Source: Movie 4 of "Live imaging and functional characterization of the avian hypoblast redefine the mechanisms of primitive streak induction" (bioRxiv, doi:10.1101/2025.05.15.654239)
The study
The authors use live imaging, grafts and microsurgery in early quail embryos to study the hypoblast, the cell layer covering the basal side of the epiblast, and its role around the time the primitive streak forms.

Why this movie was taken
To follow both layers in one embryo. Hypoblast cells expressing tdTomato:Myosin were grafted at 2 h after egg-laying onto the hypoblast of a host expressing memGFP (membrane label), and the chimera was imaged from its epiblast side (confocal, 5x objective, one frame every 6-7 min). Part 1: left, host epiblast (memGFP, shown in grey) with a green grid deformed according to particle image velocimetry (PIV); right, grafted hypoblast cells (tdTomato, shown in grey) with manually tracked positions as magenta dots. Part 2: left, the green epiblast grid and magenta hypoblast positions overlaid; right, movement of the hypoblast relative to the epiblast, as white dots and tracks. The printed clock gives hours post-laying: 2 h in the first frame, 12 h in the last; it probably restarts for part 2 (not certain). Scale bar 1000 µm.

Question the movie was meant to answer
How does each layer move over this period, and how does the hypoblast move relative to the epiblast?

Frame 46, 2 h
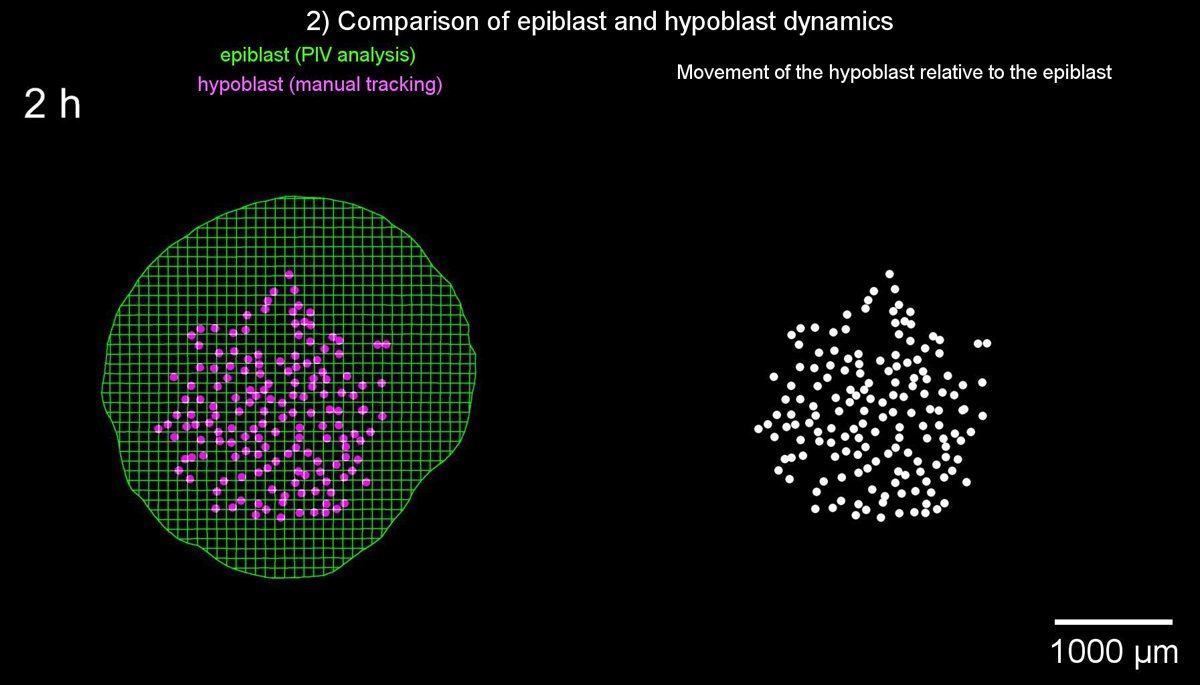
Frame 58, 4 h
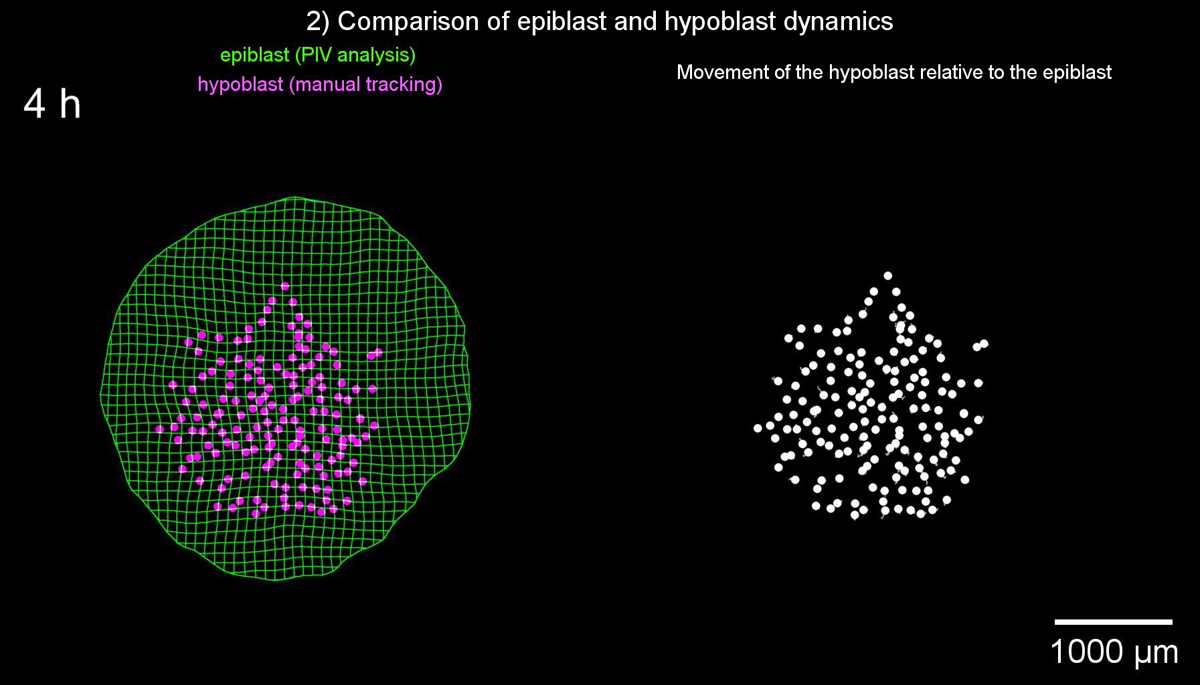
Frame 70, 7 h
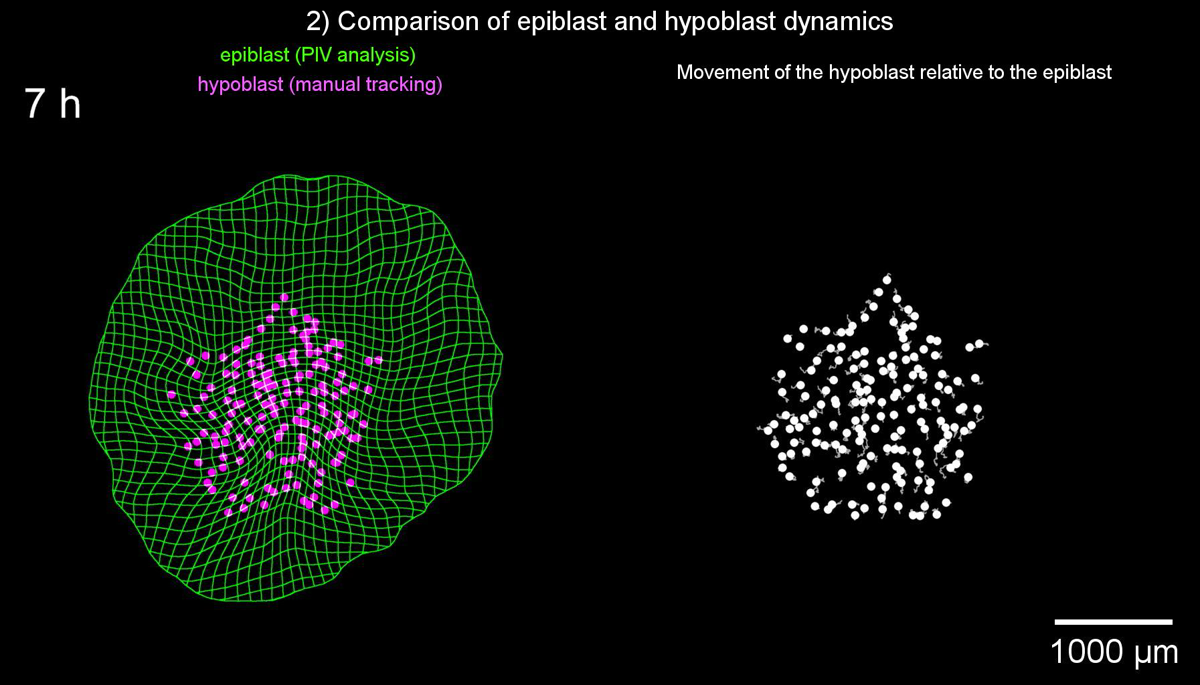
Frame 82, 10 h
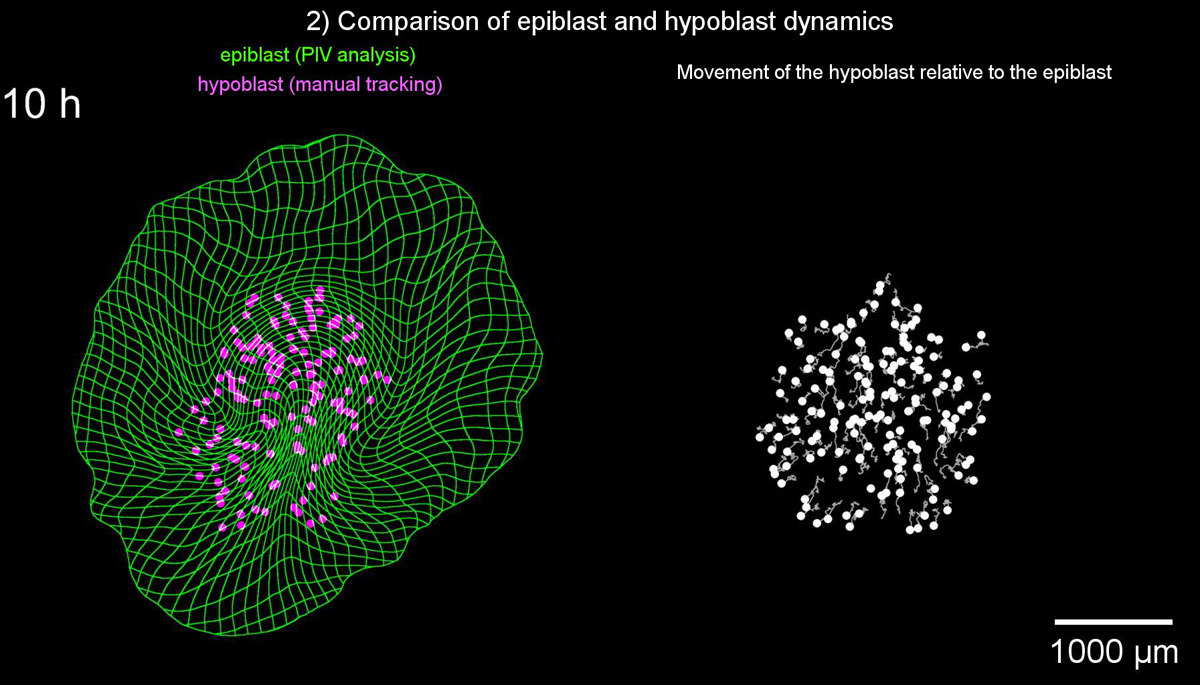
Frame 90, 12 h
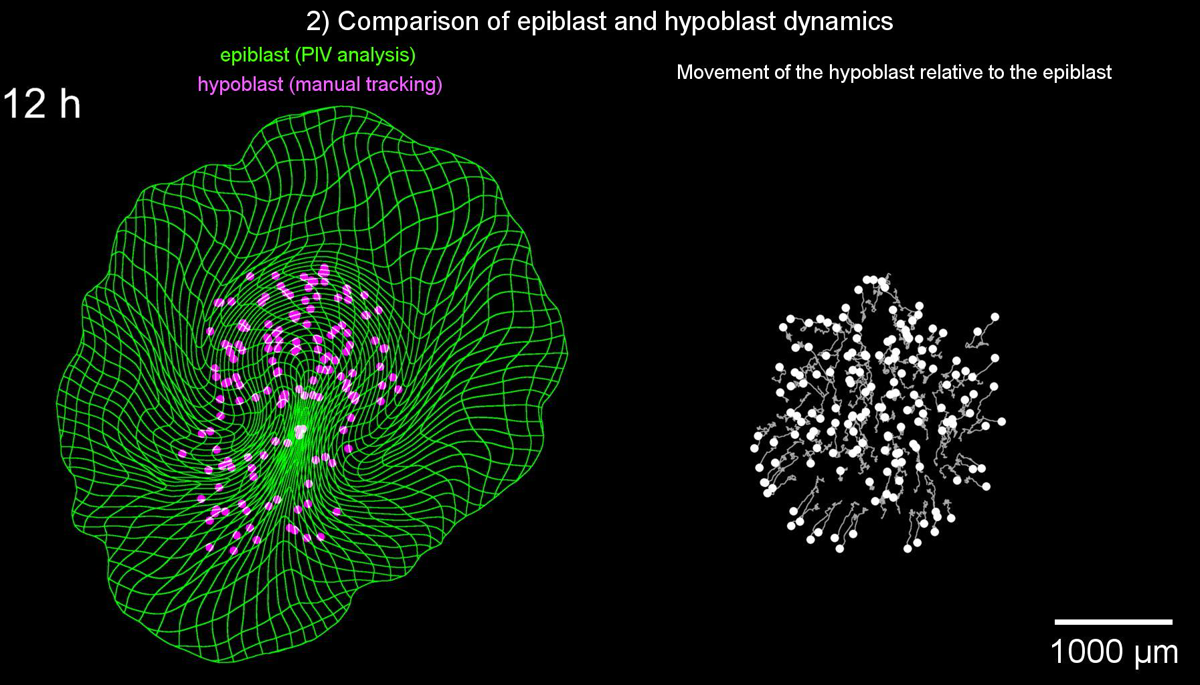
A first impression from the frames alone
Outward slip of the hypoblast starts at the rear and flanks, reaches the front last, and may be area conservation rather than growth. Seen: until about 7 h the relative tracks are short and mixed. By 10 h rear and flank cells point outward, and by 12 h the front does too, with almost no rotation and no shared anterior heading. So the epiblast transmits rotation to the hypoblast almost completely but transmits area change incompletely. The hypoblast field is about 2.0 x 1.9 mm at 2 h and about 2.4 x 1.8 mm at 12 h, so its outline area changes only modestly overall, after a narrower phase around 7-9 h. Inference: the outward tracks could mean active spreading of the hypoblast. They could equally mean a sheet that keeps its area while the epiblast patch above it shrinks by convergence and perhaps ingression. The notes lean towards spreading, but these two readings have not been separated. The rear-first order suggests slip starts where epiblast strain is steepest, as expected if adhesion between the layers yields above a threshold strain.

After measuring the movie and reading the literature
Hypoblast spreads outward, rear first, beyond its epiblast
In the one quail embryo measured, the lower cell layer is carried round by the layer above and shrinks with it until about 8 hours, and then, starting at the rear, spreads outward by about a third while the layer above changes little in area.

What could not be tested comes first. Only one embryo shows both layers to 12 h, the epiblast PIV could not be checked against tracked epiblast cells, and no movie perturbs adhesion. Everything below on slip concerns that embryo.

The hypoblast lies under the epiblast while the primitive streak forms. The first reader saw it slip outward, rear first, and asked whether it spreads or only keeps its area while the epiblast shrinks.

I tracked 157 grafted cells and followed the printed epiblast grid. The relative map is a running sum of velocity differences, so I compared areas directly.

From 2 to 8.4 h both layers shrink, to 0.76 and 0.81, and 113 of 149 cells drift slightly inward by 7.5 h. From 8.4 to 12 h, 50 of 55 outer cells slip outward, but only 38 of 66 inner cells do. The hypoblast grows 1.36-fold and the epiblast beneath it 1.03-fold (83 cells); a linear fit gives 1.27 and 0.90. Local growth is patchy: the hypoblast exceeds the epiblast in 81 of 137 triangles.

The two readings can be partly separated. From 9.5 to 12 h the hypoblast grows 1.32-fold under an epiblast of unchanged area, so constant hypoblast area is rejected there. Started at 7.5 h, the fit gives 1.17 and 0.79, so about half of the gap is epiblast shrinkage. Both processes contribute before 9 h.

The order holds: onset is near 8 h at the rear, 10 h at the flanks and 10.6 h at the front, and excess divergence appears in the rear third before the front third. Rotation is passed on with local curl slopes of 1.0 falling to 0.8, while divergence gains an added term. A strain threshold is not shown, since strain and position share one axis.

Hypoblast growth also appears in Movie 2 (x2.4) and Movie 5 (sham x2.2, filter x1.2). Neither shows slip over time.

The preprint already reports that relative motion is mostly area expansion, and plots this chimera in Fig S3D; Fig 1E shows rear-first growth. The nearest other paper opened, PMC4029171, describes endoblast partly displacing hypoblast without tracking both layers. What is left is a refinement: the area comparison and its timing.

One question stays open. The paper calls the expansion intrinsic, yet in the single movie per condition the filter sheet grew much less than the sham. Measuring area and nuclei in all 7 filter and 4 sham embryos would test whether contact is needed.

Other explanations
1. Hypoblast of constant area under a shrinking epiblast. Against for 9.5-12 h: hypoblast x1.32, epiblast x1.00. As sole cause of the late slip about 5%. As a contributor it stands: by the linear fit the epiblast loses 10% from 8.4 h and about 21% from 7.5 h, and it may account for much of the whole-field gap before 9 h. At the rear third it does not fit even early (7.5-9 h: hypoblast +13.3, epiblast +5.2 %/h).
2. Recovery of a hypoblast compressed before 8 h. Not excluded in Movie 4 (return to 1.02). Against: grafts from 7 h exceed x2. About 15% as main cause.
3. Adhesion yielding above a strain threshold. Not shown, about 10%. For: onset is earlier where epiblast shear is larger (rho -0.53). Against: both follow the front-rear axis; slip is smaller where the epiblast moves fastest (rho -0.58) and follows distance from centre (0.50) more than strain (0.29); curl stays coupled. The needed laminin or integrin tests cannot be run.
4. PIV or tracking error as the whole cause. About 8%: both are unvalidated, but hypoblast-only nuclear grafts also grow.
5. Insertion of cells, such as endoblast entering from the rear. Would suit the rear-first order; not testable here.

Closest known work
Source preprint (opened): same chimera and same main result; it does not give area ratios of both layers or onset by region in what I read.
PMC4029171 (opened, passages): chick review and model; hypoblast is partially displaced by expanding endoblast at stage XIV, drawn as animated polygons and not measured; it also notes that matrix moves with the cells. Same: a lower-layer expansion near streak formation. Differs: no live two-layer tracking.
PMC11087055 (opened, passages): epiblast vortices and streak shape; no hypoblast area in passages returned. PMC11424473 (opened, passages): epiblast mechanics; hypoblast appears only in references returned.
Six searches showed no other paper on hypoblast slip. Left as new: the two-layer area comparison and regional timing, both refinements.

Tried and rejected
Pull-back reading of the relative map. Yellow-ring segmentation in Movie 5: broken ring in many frames, replaced by grid tracking. Nuclear counts in Movie 5: estimates jump from 1112 to 2078 with brightness changes. Nuclear density in Movie 2: peaks per pixel fall only 0.099 to about 0.077 and green 0.57 to 0.32 while area grows x2.4; saturated, so spreading and division are not separated. Strain threshold: not separable from position.

